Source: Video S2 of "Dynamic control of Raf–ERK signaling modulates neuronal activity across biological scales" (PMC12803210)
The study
The authors build opto-miniRaf, a blue-light switch for ERK signalling small enough for AAV delivery. They use it with calcium imaging in cultured neurons and in mice to ask whether ERK affects ongoing neuronal activity.

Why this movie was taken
It is a reference recording for comparison with cultures given inhibitors or light. Primary rat cortical neurons carry opto-miniRaf and the calcium indicator jRCaMP1a (red, brighter when calcium rises), and are imaged at 13 days in vitro. If S2, this is after 5 min of dark incubation; if S3, it is before the MEK inhibitor PD098059 is added. Single panel, red channel only, epifluorescence, 10× objective. The methods give 4 frames per second; the units of the printed clock are not stated. Scale bar 100 µm.

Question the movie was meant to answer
What spontaneous calcium activity do these neurons show without drug or light, and how is it distributed across cells and over time?

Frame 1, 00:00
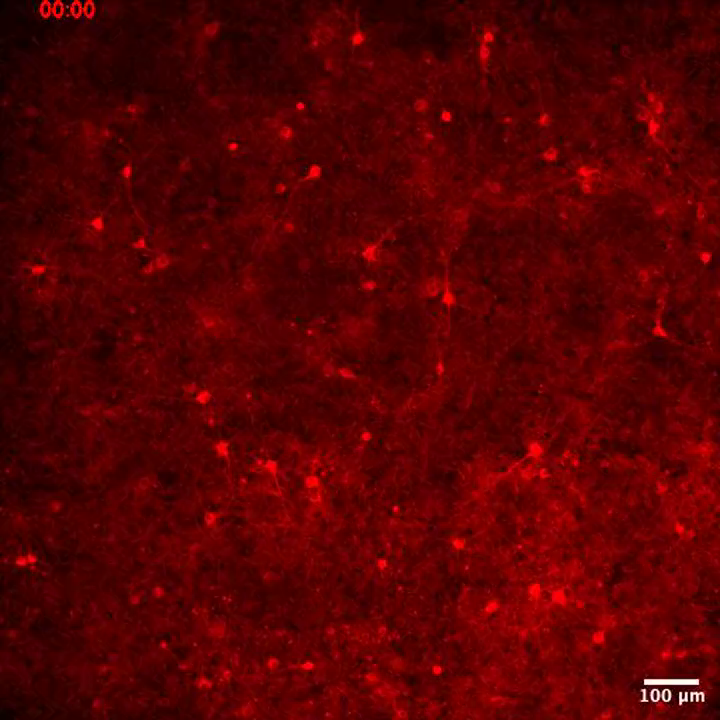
These rat cortical neurons have had 13 days to grow axons and dendrites and wire themselves into a recurrent synaptic network, with glutamatergic cells exciting one another and GABAergic cells restraining them. When a neuron fires, calcium enters through voltage-gated channels and, at excited synapses, NMDA receptors. jRCaMP1a binds that calcium and brightens, then dims over a second or so as pumps and exchangers clear it, so it reports bursts better than single spikes. Calcium entry is known to activate ERK through Ras and Raf; the study asks the reverse, whether ERK alters firing. Here opto-miniRaf should be idle without blue light, leaving only the cells' own ERK activity, so this recording sets the spontaneous baseline.

Several dozen scattered somata stand out, some with a tapering dendrite that suggests a pyramidal cell, over a haze that is probably dense neurites plus out-of-focus cells. The somata differ in brightness, and the neuropil around the group in the close-up is brighter than elsewhere. One frame cannot say whether these cells hold more calcium, express more indicator, or simply lie where labelled processes are denser. The network could be resting or partly active; only brightness changes within the same cell will tell.

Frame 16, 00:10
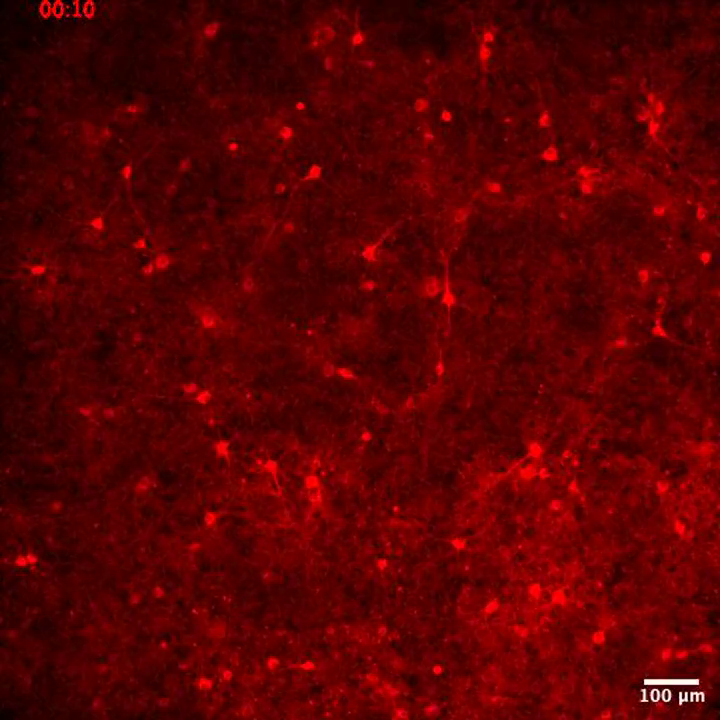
The network fires in synchronized bursts separated by quiet. By 00:01, calcium rises in somata and neuropil, clearest in the bright lower group. It is fading by 00:02 and back near its starting level by 00:05 to 00:07. A stronger burst peaks near 00:09, when about four-fifths of the measured cells light up in every part of the culture, and is already falling at 00:10. Cells of the bright group that joined the first burst join again. Such spread across hundreds of micrometres fits recurrent glutamatergic excitation recruiting the whole culture. In similar cultures, synaptic depression, potassium currents and inhibition end such bursts; I can't tell which acts here. The fall suits indicator decay, but does not fix the clock's unit: published jRCaMP1a half-decay, 0.64 s in vivo (PMC4846379), fits seconds or a somewhat shorter unit.

So 00:00 was near rest. The bright group's neuropil stays bright between bursts, pointing to denser labelled processes or more indicator. Several compact, round somata barely change, but the brightest sit at the ceiling of the display range, where a rise could not show.

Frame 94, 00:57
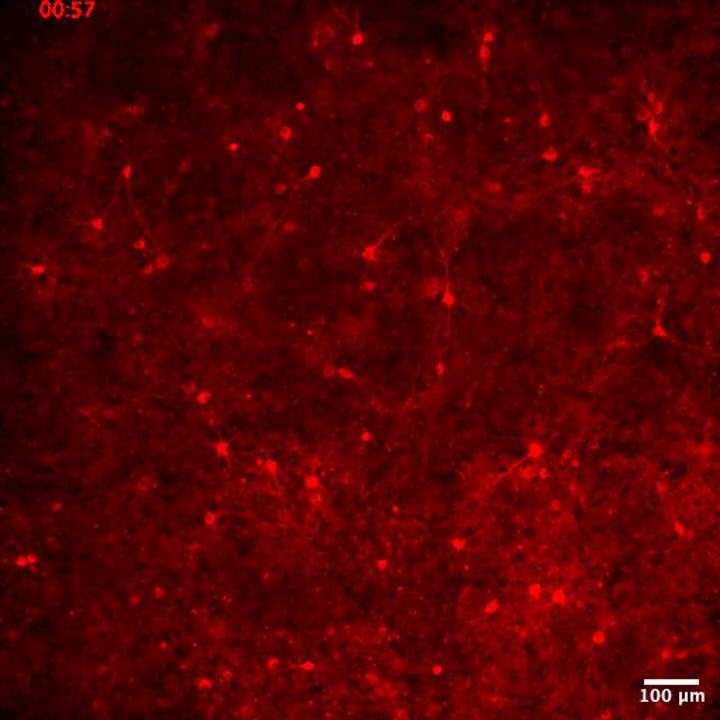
The network keeps igniting at short, irregular intervals: a moderate event at 00:16, a strong culture-wide burst at 00:24, a moderate rise at 00:40, another strong burst at 00:42 and a weaker one at 00:49, with returns to near rest between most of them. The 00:24 burst recruits about 80% of the measured cells and raises mean fluorescence by about 9%, more than at 00:42; the extra brightness of the lower group at 00:25 is its fading tail. Small cells beside the large pyramidal-looking neuron and others far across the culture join each time, and the neuropil rises with them. This repeated membership suggests that stable connections, rather than chance firing, decide who joins. Synapses and potassium currents probably need some recovery after each burst, but a strong one at 00:42 only two or three units after a smaller rise shows that the wait can be short.

The pyramidal-looking neuron and several compact somata look steadily bright, but they are at the display ceiling, so their steadiness says nothing about their firing.

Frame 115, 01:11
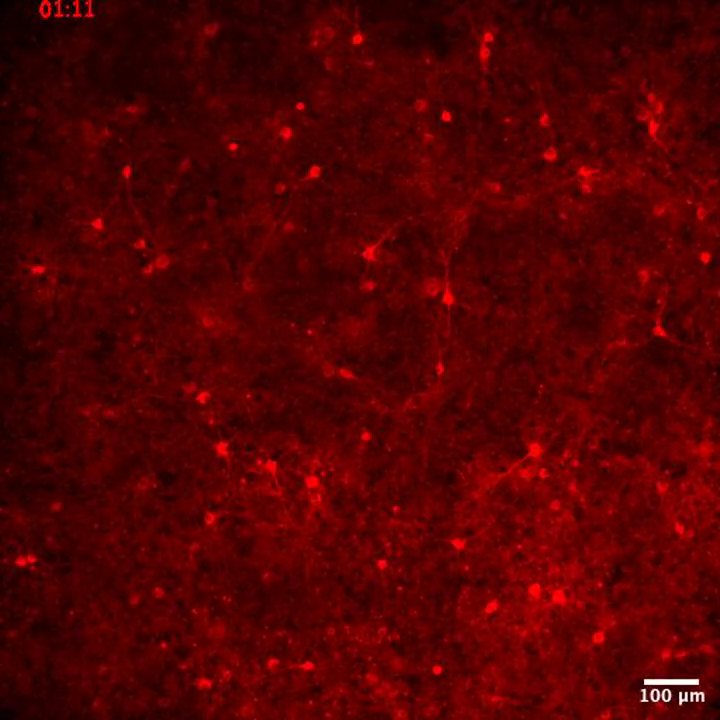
The network fires a strong culture-wide burst at 01:00, and nearly all measured cells join: the small cells beside the large pyramidal-looking neuron, the lower group and cells far across the culture, with neuropil rising around them. By 01:02 calcium is nearly back to rest, so pumps and exchangers clear the load quickly and jRCaMP1a releases it.

At 01:05 calcium is up again, modestly, in about a quarter of the cells, and at 01:10 in rather more than 40%, again in all parts of the culture. Because 01:02 was dim, these are new rises rather than a lingering tail. The network can therefore re-ignite within about five clock units. The later events may be weaker because synapses are still depleted or potassium currents persist, or because each ignition recruits a different number of cells and spikes.

Bursts thus differ in size and are irregularly spaced, sometimes close together, without drug or light.

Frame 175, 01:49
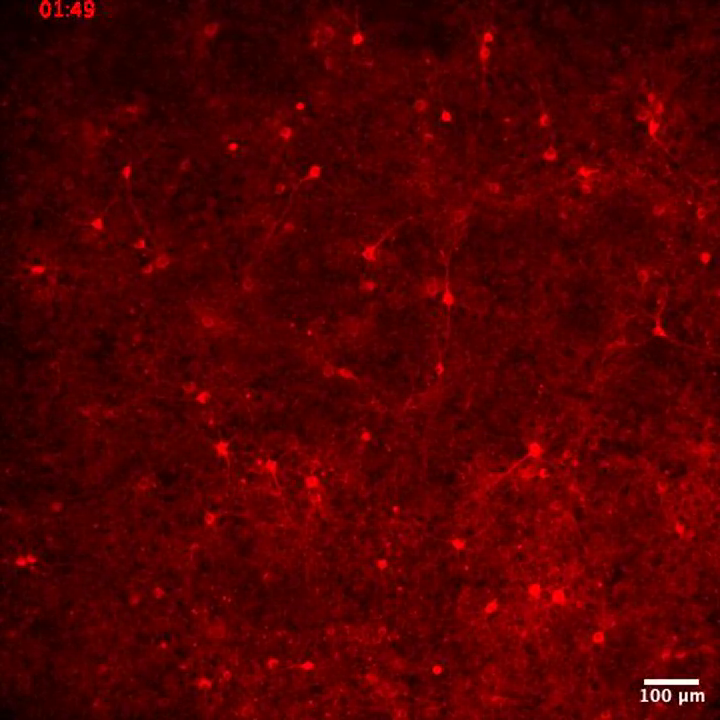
The network goes on bursting between 01:11 and 01:49. A weak rise at 01:19 is followed by a moderate one at 01:27 and a strong culture-wide burst at 01:40, which recruits over 80% of the measured cells, including the small cells beside the large pyramidal-looking neuron; a weaker rise follows at 01:44. Each fades within about three clock units, so the culture spends most of its time near rest and a few isolated looks can easily find only quiet.

The paired bursts before this stretch therefore did not silence the network. The 13 or so units between the 01:27 and 01:40 events are well within its irregular rhythm, and ignition by chance once excitability has recovered is enough to explain them.

Between bursts somata and neuropil are slightly dimmer than in the first minute. That slow, shared fall is probably bleaching of jRCaMP1a, since burst calcium has gone within a few units. The brightest compact somata cannot show such a fall because they sit at the display ceiling.

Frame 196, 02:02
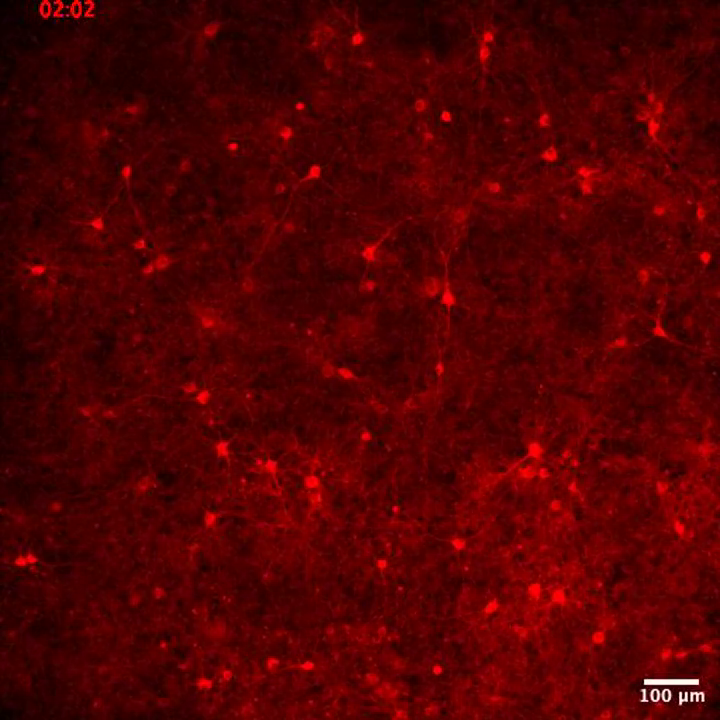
The network fires an exceptionally strong culture-wide burst at 01:50, the largest so far, raising mean fluorescence by about 18%; nearly every measured cell joins. Calcium rises in the familiar scattered somata and in the neuropil, and dendrites stand out on several pyramidal-looking cells. Dendritic calcium probably enters through both synaptic NMDA receptors and voltage-gated channels opened by back-propagating spikes. The signal is fading by 01:52 and near rest by 01:55, so even this load is cleared within a few units.

After a weak rise at 01:56, a second strong burst peaks at 02:01, recruiting over 80% of the cells, and is already decaying at 02:02, when the small cells beside the large pyramidal-looking neuron are still bright but the neuropil has dimmed. The second burst is smaller than the exceptional one before it, yet as strong as many others, so about eleven units suffice for the network to recover the power to recruit nearly all its members.

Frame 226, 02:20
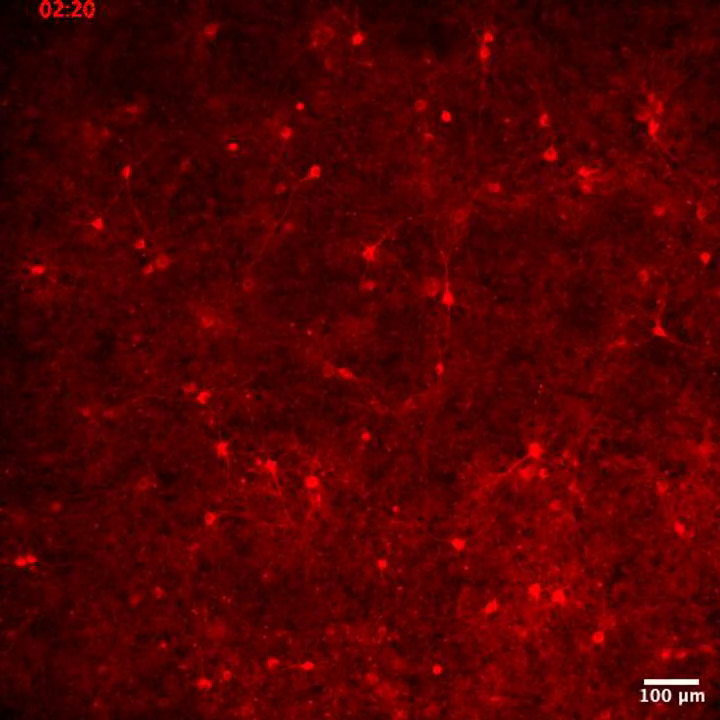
The network clears the burst it was still showing at 02:02 and fires two more strong, culture-wide bursts before 02:20. The small neurons beside the large pyramidal-looking cell, and familiar somata across the culture, dim by 02:05 and are close to rest by 02:07. At 02:10 calcium rises again in over 80% of the measured cells, and at 02:19 in almost as many; most of the last rise has already faded at 02:20.

Three bursts of similar strength, at 02:01, 02:10 and 02:19, follow each other at roughly nine-unit spacing with the same members. Synaptic vesicle pools and potassium currents must therefore recover enough within nine units to support nearly full recruitment again. A gradual loss of strength through the three, from about 10 to 8.5% of mean fluorescence, could reflect incomplete recovery, but is small enough to be chance.

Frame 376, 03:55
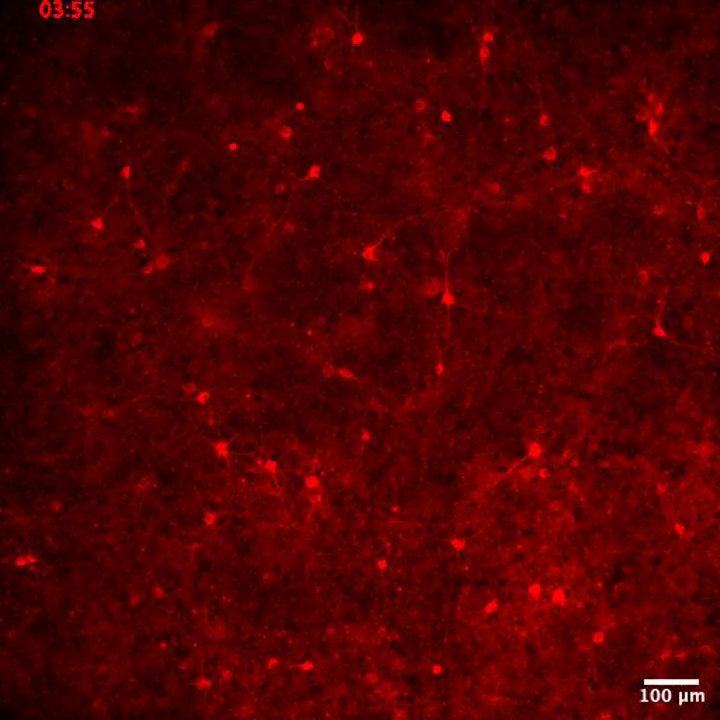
The network bursts repeatedly from 02:20 to 03:55. Strong or clear culture-wide events come at 02:40, 02:54, 03:21, 03:32, 03:42 and 03:50, with weaker ones at 02:45, 03:01 and 03:26 and still smaller ripples between. The 03:50 burst is among the largest yet and recruits over 90% of the measured cells. The small neurons beside the large pyramidal-looking cell join the clear events, as do cells far across the culture. Bursts of unequal size at intervals of about 4 to 20 units fit a recurrent network that ignites whenever chance firing meets enough recovered excitability; the longer wait before 03:21 contains only weak rises.

At 03:55 the culture has returned to rest, about five units after the 03:50 burst. Resting somata and neuropil are slightly dimmer than at 02:20. Calcium is cleared within a few units of each burst, so this shared, gradual fall is better explained by jRCaMP1a bleaching than by leftover calcium. Several compact somata seem steadier only because they sit at the display ceiling.

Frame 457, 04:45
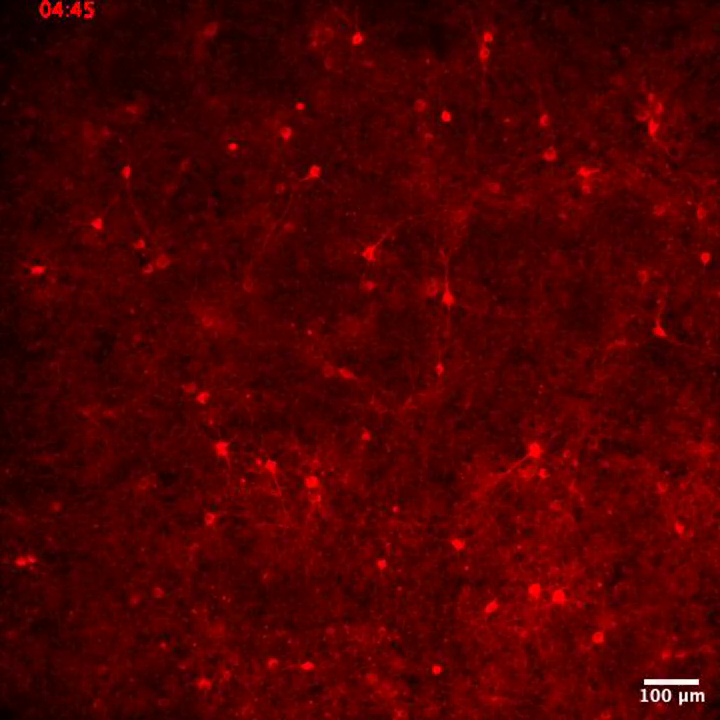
The network continues to burst from 03:55 to 04:45. Moderate events at 03:57 and 04:16 and clearer ones at 04:09 and 04:41 each raise calcium in roughly half to seven-tenths of the measured cells, with weak ripples such as 04:05 and 04:25 between them. The small neurons beside the large pyramidal-looking cell and the surrounding neuropil join even the moderate events, so these are culture-wide ignitions with fewer cells or fewer spikes per cell, not local activity.

None matches the 03:50 burst, and the gap between 04:16 and 04:41 holds only weak rises. Slow recovery of synapses, a shift toward inhibition or chance could each make this stretch less vigorous, but bursting has clearly not stopped. Such variation without drug or light belongs to the baseline itself, and a comparison recording must allow for it.

Somata and neuropil are near rest at 04:45, four units after the last event, and slightly dimmer than at 03:55, which again fits slow bleaching.

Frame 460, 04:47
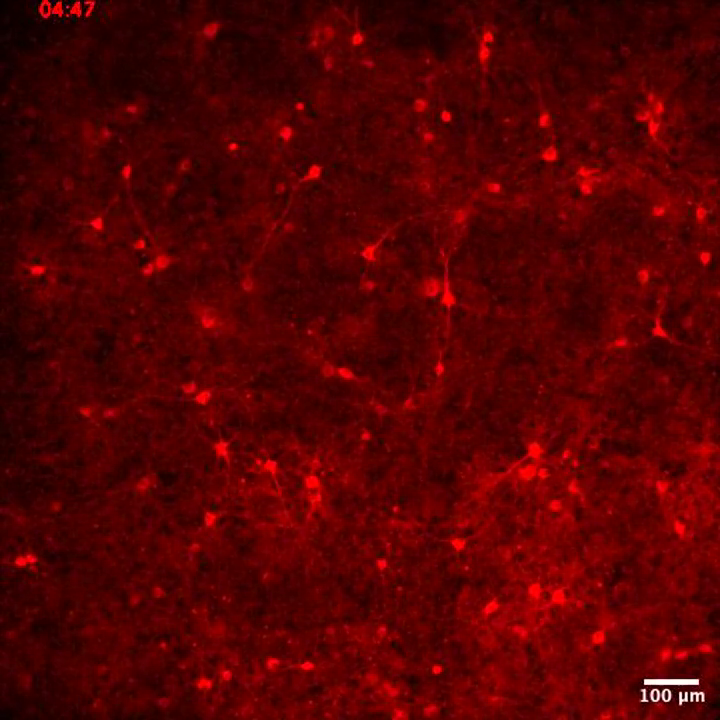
The network ignites again: at 04:46 it is still close to rest, and by 04:47 calcium is up in somata across the whole culture, in about nine-tenths of the measured cells. Familiar participants return, including the small cells beside the large pyramidal-looking neuron, one of which goes from barely visible to nearly as bright as it. Neuropil rises in the lower group, and dendrites sharpen on several pyramidal-looking cells. Distant cells rise within about one clock unit, as expected if fast synaptic excitation recruits them; slow diffusion of a signal could hardly cover that distance so quickly. The sampling is too coarse to show where the burst began.

This burst comes only about six units after the 04:41 event and is stronger, so recovery need not be long for recruitment to be nearly complete. Fine dendrites that looked faint at 04:45 reappear, so their faintness reflected low calcium rather than lost focus. Several compact somata again barely change, but they lie at the display ceiling.

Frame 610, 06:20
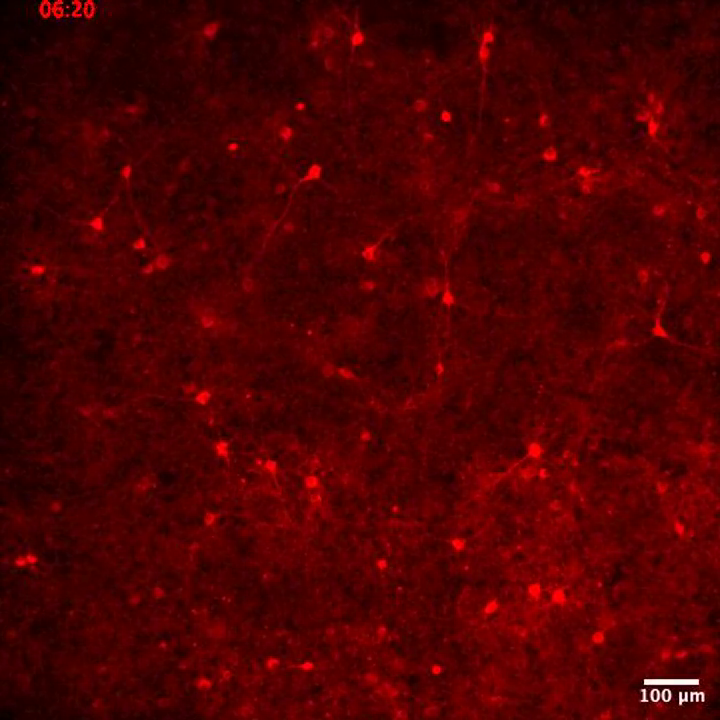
The network clears the 04:47 burst by 05:02 and goes on bursting up to 06:20. The small neurons beside the large pyramidal-looking cell, bright at 04:47, are faint again by 05:02, as are distant participants and the neuropil: pumps and exchangers have removed the calcium and jRCaMP1a has released it. Culture-wide events follow at 05:05, 05:40, 05:44, 05:54 and 06:00, the strongest at 05:54 with nearly four-fifths of the measured cells. Between 05:05 and 05:40 only weak rises appear, the longest spell yet without a clear burst; then four come within twenty units. Clusters and gaps of this kind show how irregular ignition can be without drug or light.

At 06:19 a smaller event raises calcium in over a third of the cells in all parts of the culture. Some pyramidal-looking neurons of the upper culture respond strongly, their long dendrites sharpening, whereas the small neurons beside the large cell rise only modestly. Their sharp dendrites at 06:20 are the tail of this event, so recruitment differs from one ignition to the next.

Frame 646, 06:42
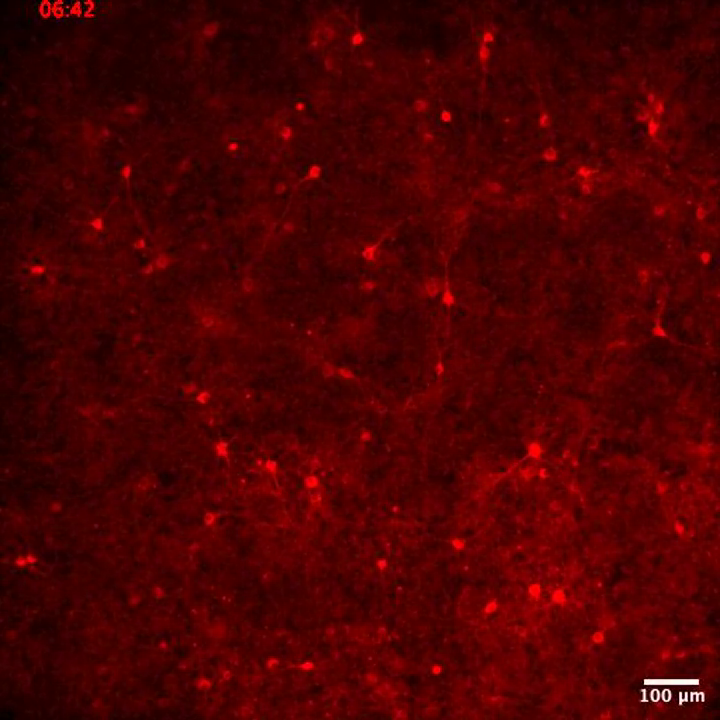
The network first fires another culture-wide burst at 06:22, only three units after the event whose tail showed at 06:20. About 70% of the measured cells join, including the small neurons beside the large pyramidal-looking cell, which had risen only modestly just before, so the first, partial ignition did not exhaust them. Calcium is falling by 06:24. A weaker rise at 06:30 and a slight one near 06:35 follow, the latter including small somata in the lower group.

The upper-culture dendrites lose their contrast by 06:42 because calcium from these events has been cleared; a focus shift is not needed to explain it.

Near 06:40, with the culture at rest, one soma in the bright cluster at the upper edge brightens by about a third and fades over some five units while neighbours stay still. That cell probably fired on its own, outside any network burst, so between bursts the neurons are not all silent.

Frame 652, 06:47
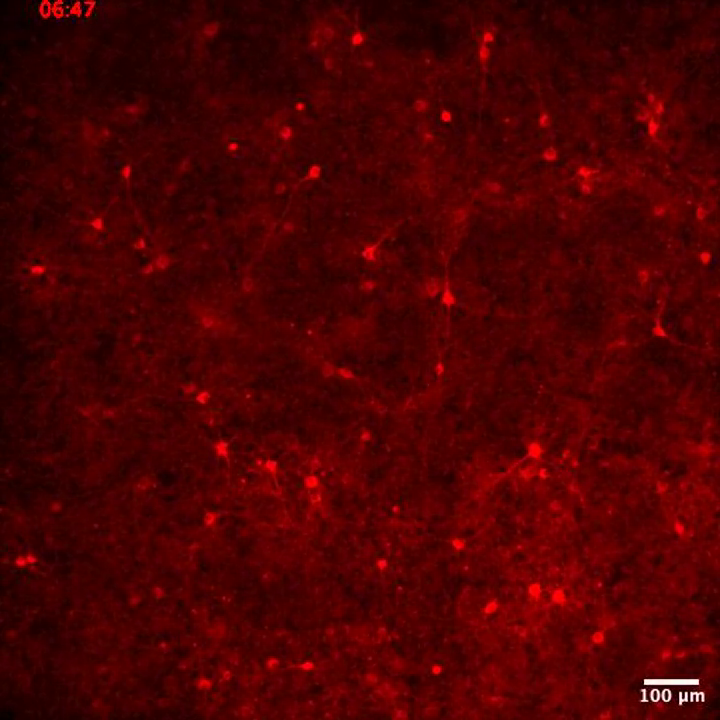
The network fires another culture-wide burst and clears most of its calcium within this short interval. It is still at rest at 06:44. By 06:45 calcium is up in more than 80% of the measured cells, many of them familiar and far apart, with dendrites sharpening on pyramidal-looking cells and neuropil rising in the lower group. The faint small neuron beside the large pyramidal-looking cell becomes nearly as bright as it.

The rise takes one clock unit or less. By 06:46 somata and neuropil are dimming, and by 06:47 they are near rest. This asymmetry fits fast recurrent excitation opening calcium channels together, then slower removal by pumps and exchangers and calcium release from jRCaMP1a. The decay tracks that clearance, so firing probably stopped sooner.

Both 06:42 and 06:47 look quiet, so a whole strong burst fits inside five clock units. The recurring membership again points to stable wiring, and the strength of this burst, after weaker events at 06:30 and 06:35, shows the network fully able to recruit its members.

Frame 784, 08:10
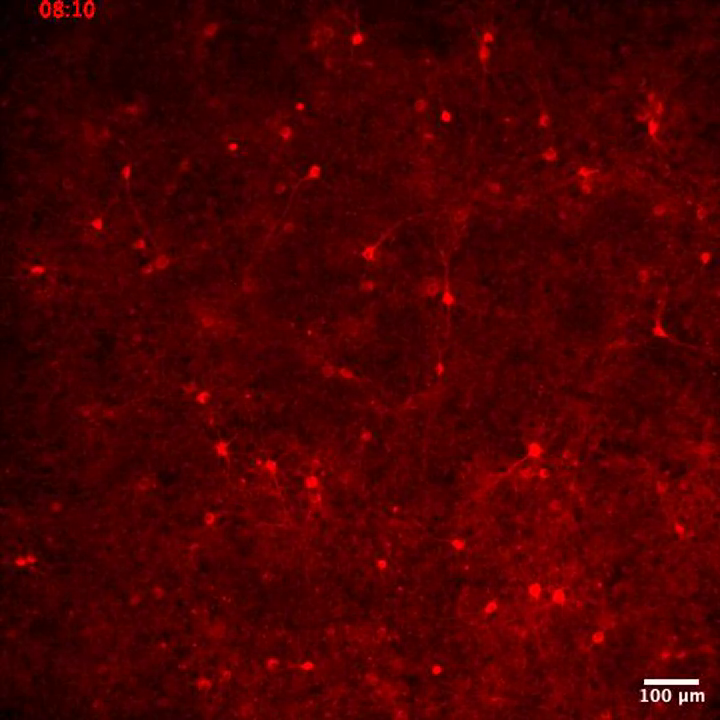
The network bursts many times between 06:47 and 08:10. A burst at 06:52 is almost as strong as the one at 06:45, only about seven units earlier; others follow at 07:04, 07:21, 07:42, 07:49 and 08:02, with smaller events at 07:54 and 08:00. At 07:42 familiar participants far apart brighten together, including the small neurons beside the large pyramidal-looking cell. Neuropil rises in the lower group and dendrites sharpen on several pyramidal-looking cells, so calcium enters processes as well as somata. The same membership each time fits stable recurrent wiring.

At 08:02 a burst recruiting about 85% of the cells comes only two units after a smaller ignition at 08:00. Partial ignition therefore need not leave the network refractory, perhaps because it depletes few synapses.

By 08:10 several participants and the neuropil are slightly dimmer than at 06:47. Since each burst clears within a few units, that slow fall is probably bleaching; compact somata seem steady because they sit at the display ceiling.

